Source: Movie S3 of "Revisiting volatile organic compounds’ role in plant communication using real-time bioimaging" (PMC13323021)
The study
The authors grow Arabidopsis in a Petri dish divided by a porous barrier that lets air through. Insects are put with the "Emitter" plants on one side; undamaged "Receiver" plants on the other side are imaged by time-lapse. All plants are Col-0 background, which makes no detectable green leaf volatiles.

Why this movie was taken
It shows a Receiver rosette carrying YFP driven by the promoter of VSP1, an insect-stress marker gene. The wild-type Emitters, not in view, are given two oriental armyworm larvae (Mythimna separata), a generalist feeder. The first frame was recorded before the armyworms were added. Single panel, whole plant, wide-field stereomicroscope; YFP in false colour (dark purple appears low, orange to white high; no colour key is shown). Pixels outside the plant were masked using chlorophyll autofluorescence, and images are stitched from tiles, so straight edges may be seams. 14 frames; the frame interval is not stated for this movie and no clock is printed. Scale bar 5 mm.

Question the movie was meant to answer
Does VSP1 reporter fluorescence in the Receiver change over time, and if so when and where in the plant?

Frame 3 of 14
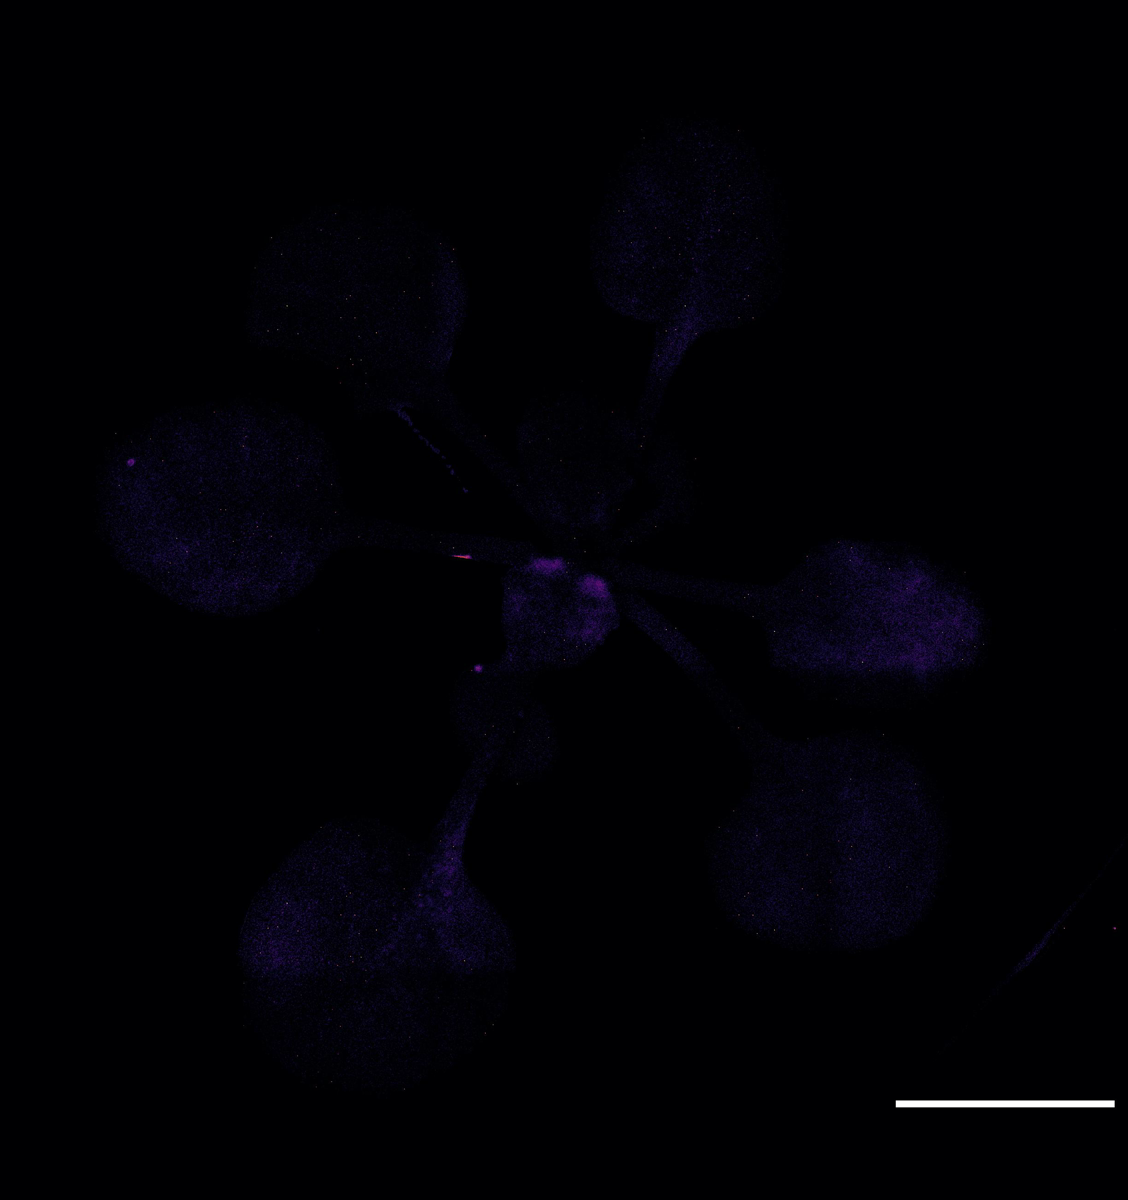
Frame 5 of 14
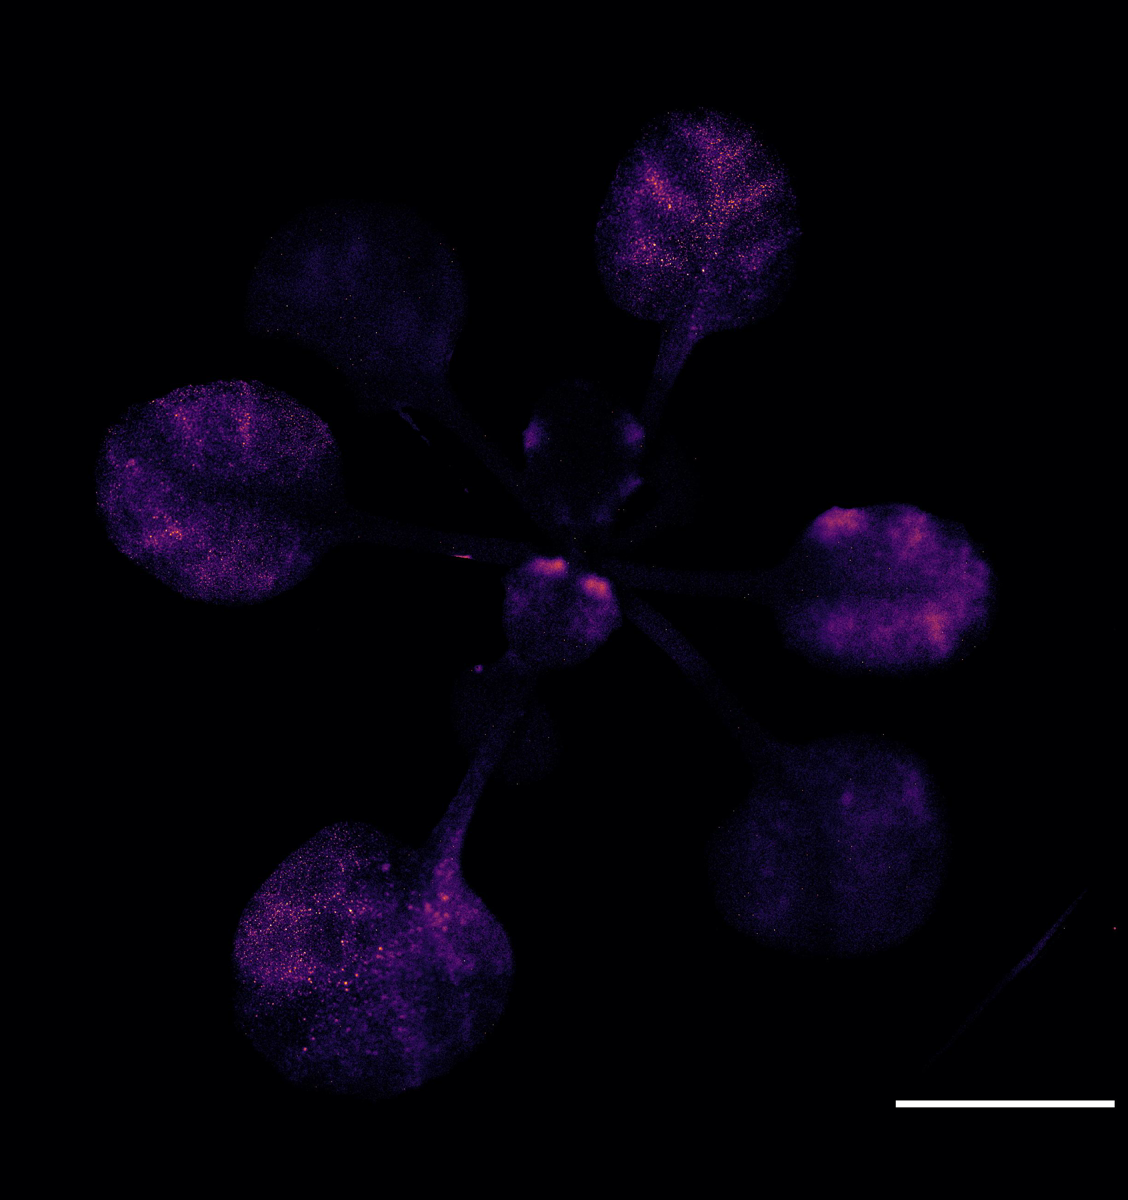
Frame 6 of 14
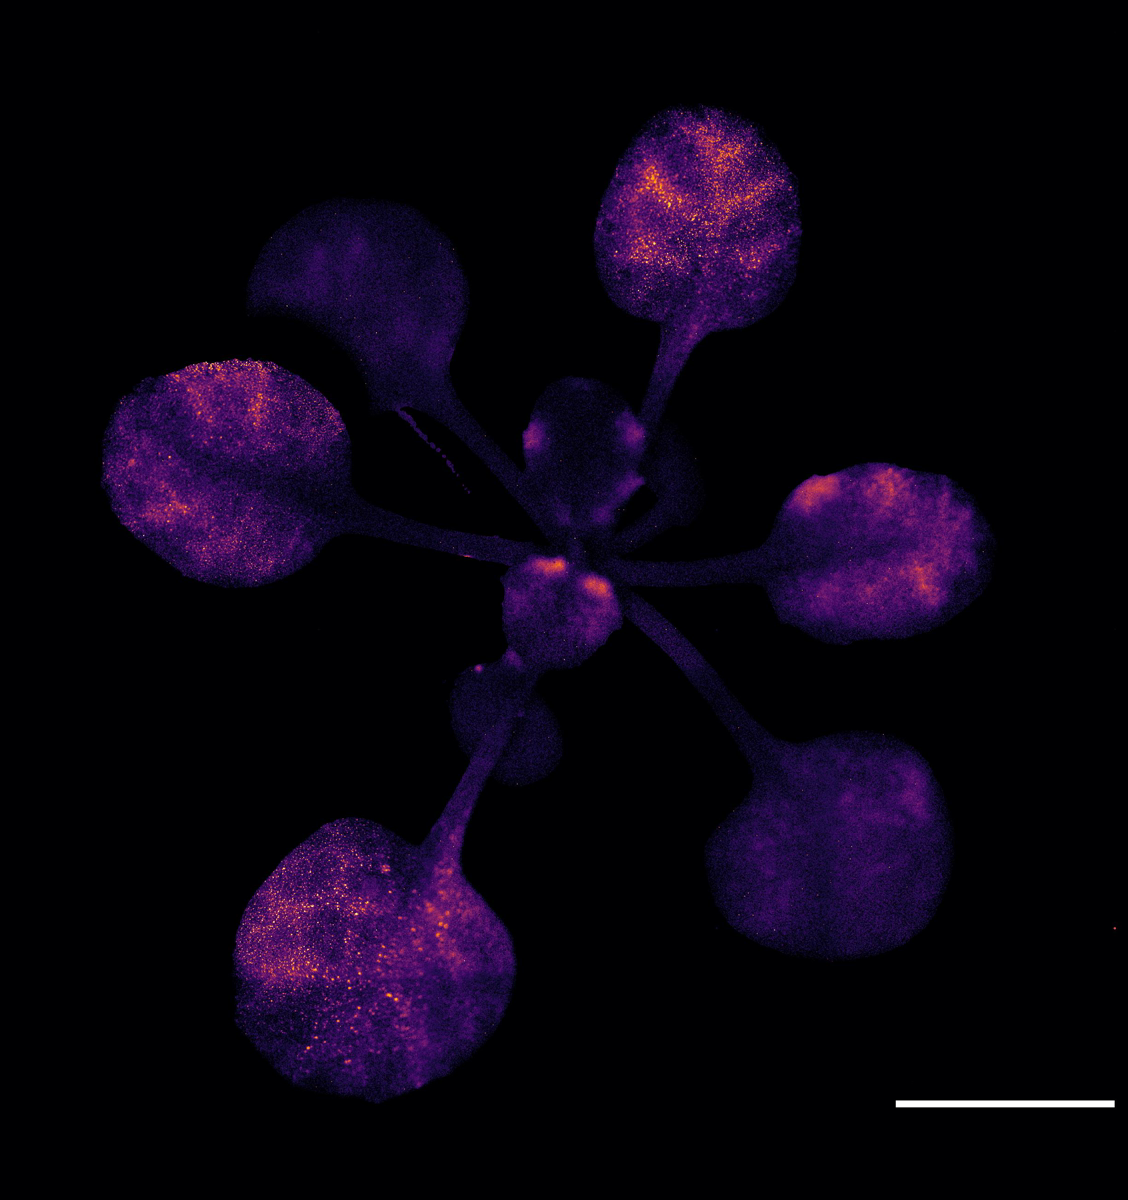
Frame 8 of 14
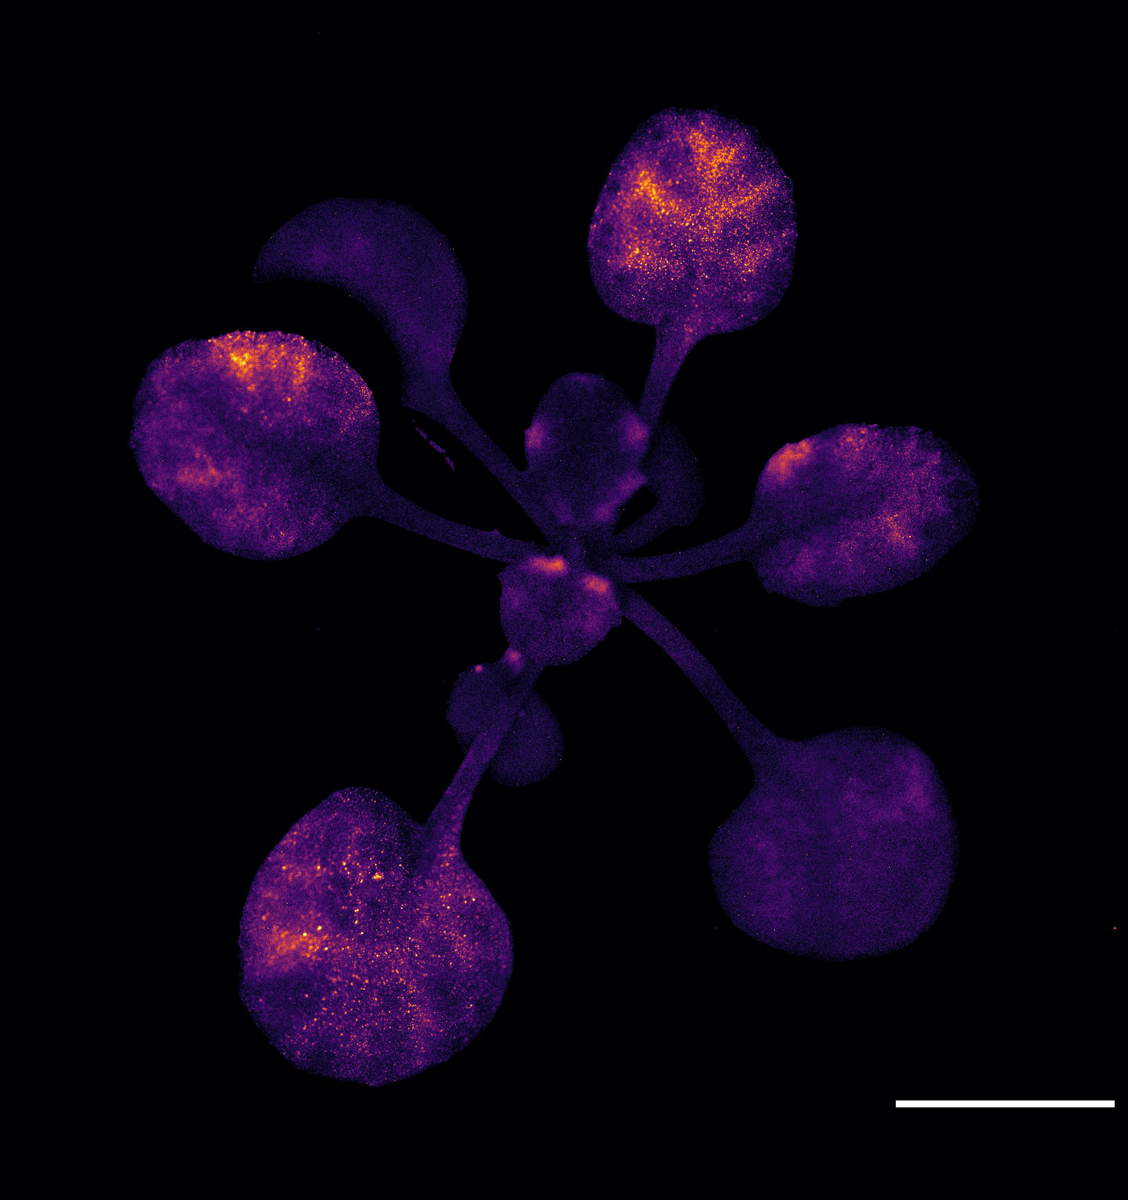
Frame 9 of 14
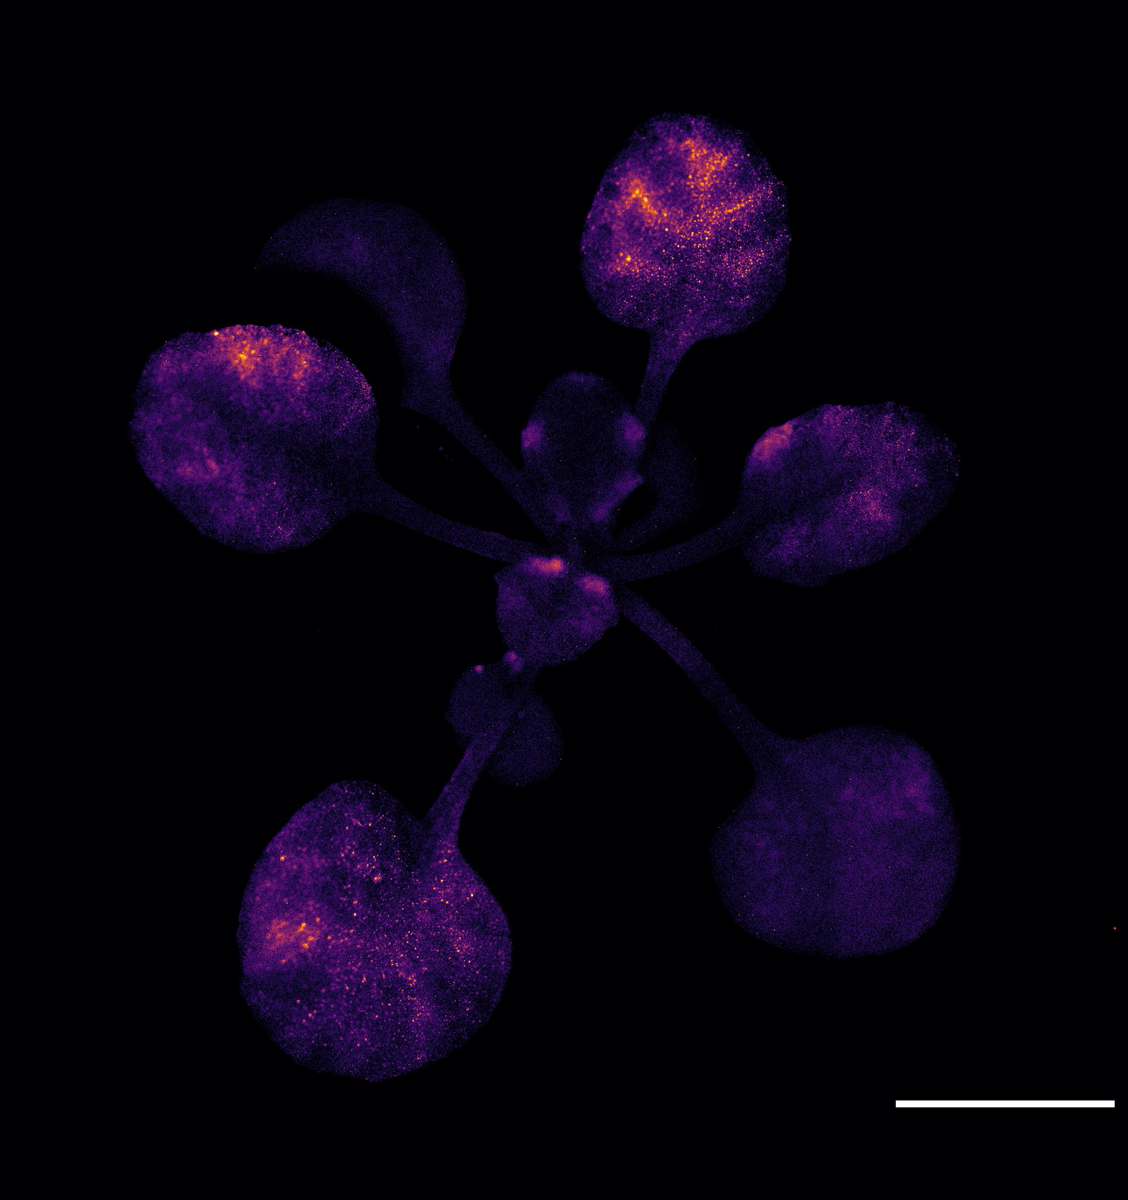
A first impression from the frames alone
VSP1 response seems to follow leaf order: cotyledons and the probable first leaf pair stay nearly silent while later leaves respond. Seen: the two weak blades are round, have long slender petioles, and lie almost opposite each other. The two small basal leaves also lie opposite each other, on an axis roughly at right angles to the weak pair. Established: Arabidopsis leaves 1 and 2 arise nearly opposite and approximately perpendicular to the cotyledons. Inference: the weak blades are leaves 1 and 2, so the silent organs are the oldest, and competence or exposure changes at about leaf 3. This differs from the earlier notes, which called the large speckled blade the oldest-looking. It would turn patchy leaf-to-leaf variation into a rule based on age or juvenile phase. One weak blade becomes partly covered, but it already lagged before that, and the uncovered one is weak too.

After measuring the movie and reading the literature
Oldest leaf pair: weak here, not elsewhere
In one Arabidopsis plant the two leaves that look like the first true pair glow only weakly when neighbours are eaten, but in two other plants, exposed to a different insect, the matching pair glows as strongly as the rest, so a rule that the oldest leaves stay silent does not hold across the plants available.

What could not be tested comes first: no leaf-emergence record, no second armyworm plant, no uniform methyl jasmonate exposure and no dish rotation are available. Age, competence and exposure are therefore untested causes, and leaf numbers are inferred from geometry.

Arabidopsis makes its first two true leaves nearly opposite each other and roughly at right angles to the cotyledons (established knowledge). In the armyworm Receiver the two dim blades lie at 127 and 319 degrees, close to perpendicular to small basal cotyledons at 38 and 248 degrees. Calling them leaves 1 and 2 is a sound inference.

The weakness is real in this one plant. The pair peaks at 23 and 36 display units against 50 to 87 in the other four blades. It is the lowest two at each of frames 4 to 9. But it is not the lowest two at frames 2-3, and by frame 14 the uncovered SE blade is no longer below E and W. Nor is that blade silent. All organs brighten between frames 5 and 6, including cotyledons, so part of the weak signal may be a display offset.

The proposed rule fails elsewhere. The same geometry picks a presumed first pair in both diamondback moth movies, and weak amplitude repeats in 0 of 2. In S1 one of these leaves is the brightest on the plant. The insect differs, so an armyworm-only effect is not excluded, but it rests on one plant.

A softer idea, that this pair starts late, has mixed support. It is last to reach its own half-maximum in 2 of 2 moth plants, but not in the armyworm plant at any threshold from 10 to 80 per cent. In S2 it is also dimmest in raw value during the early rise. In S1 this holds only at frame 3; otherwise the bottom leaf is among or above the brightest, so that lag depends on scaling each leaf to itself. S1 is also partly saturated.

Graded sensitivity with leaf age or position remains slightly ahead of chance leaf variation; the link to stimulus strength rests on the paper's statement that armyworm induces less and is inference. A one-sided plume is unlikely, since the weak blades are on opposite sides; low leaf position could contribute.

The paper shows the dim blades in Fig. 1d but does not discuss leaf order. Leaf-age effects on stress reporters are known; the nearest paper opened, PMC6897264, found them at only one jasmonate dose. What remains new is a possible leaf order of VSP1 induction, which needs numbered replicate plants.

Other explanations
(a) Chance leaf-to-leaf and plant-to-plant variation, 35 %. FOR: n = 1 armyworm plant; weak amplitude 0 of 2 elsewhere; S1 lag depends on scaling; the paper's boxplots are wide. For six blades, a given pair is the lowest two by chance 1 time in 15. AGAINST: S2 timing.

(b) Leaf height, focus or shading, 10 %. FOR: NW goes under the W blade; S2's back leaf under another; SE is smooth at frame 8 (CV 0.063 against 0.126-0.139). AGAINST: blur alone should not lower an area mean this much; SE is uncovered; the S1/S2 pairs become bright.

(c) One-sided volatile exposure, 5 %. Emitter direction is not given. AGAINST: weak blades are on opposite sides (127, 319 deg), with responders between. Not tested by rotation.

(d) Display scaling, mask or tile seams as whole cause, 3 %. FOR: low values, baseline jump between frames 5 and 6. AGAINST: blades differ within the same frames.

(e) The strict rule as proposed (leaves 1-2 stay nearly silent, competence begins at leaf 3), 2 %. Against: 0 of 2 other plants. An armyworm-only version is not excluded, but has n = 1.

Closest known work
Nearest opened: PMC6897264 (OPR3:YFP jasmonate reporter in Arabidopsis; passages read): leaf maturity had no significant effect after caterpillar feeding, and leaf age mattered at one of four MeJA doses (14 uM, P = 0.026). Same: jasmonate reporter compared across leaf ages. Differs: leaf extracts, direct treatment, another promoter.

PMC6369802 (opened): young and old rosette leaves differ in SA/ABA cross-talk; no volatiles or VSP1.

PMC5233801 (opened in passages; abstract): jasmonate response decays with plant age; its direction would not predict weak early leaves, though it concerns plant age.

PMC3874679 (opened): undamaged systemic leaves do not activate VSP1 without ABA; not leaf number.

PMC10582025 (opened; leaf-age words gave no match): volatile-evoked calcium in Arabidopsis.

PMC12736831 (search result only): maize leaf stage alters indole emission, the sender side.

From memory, not found by search and not a test: a maize study naming immature leaves as the main volatile sensors.

Left as new: only the per-leaf order of VSP1 induction by volatiles in a whole rosette, from three plants and unproven.

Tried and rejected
Strict silent-leaf rule: rejected (0 of 2 other plants). Lag as a rule in all plants: rejected, since in the main movie the pair is not last at any threshold. Lag in raw brightness in S1: only frame 3. Whole-blade tracking failed for NW in main and the back leaf in S2; small hand-placed tracks replaced them, so these two blades are sampled less well. Baseline subtraction made NW negative late and moved its half-rise from 5.6 to 3.7. Frame 1 is too dark for segmentation. Growth rate as an independent age marker was not used because blades tilt and move. S4/S5 cannot test leaf order.

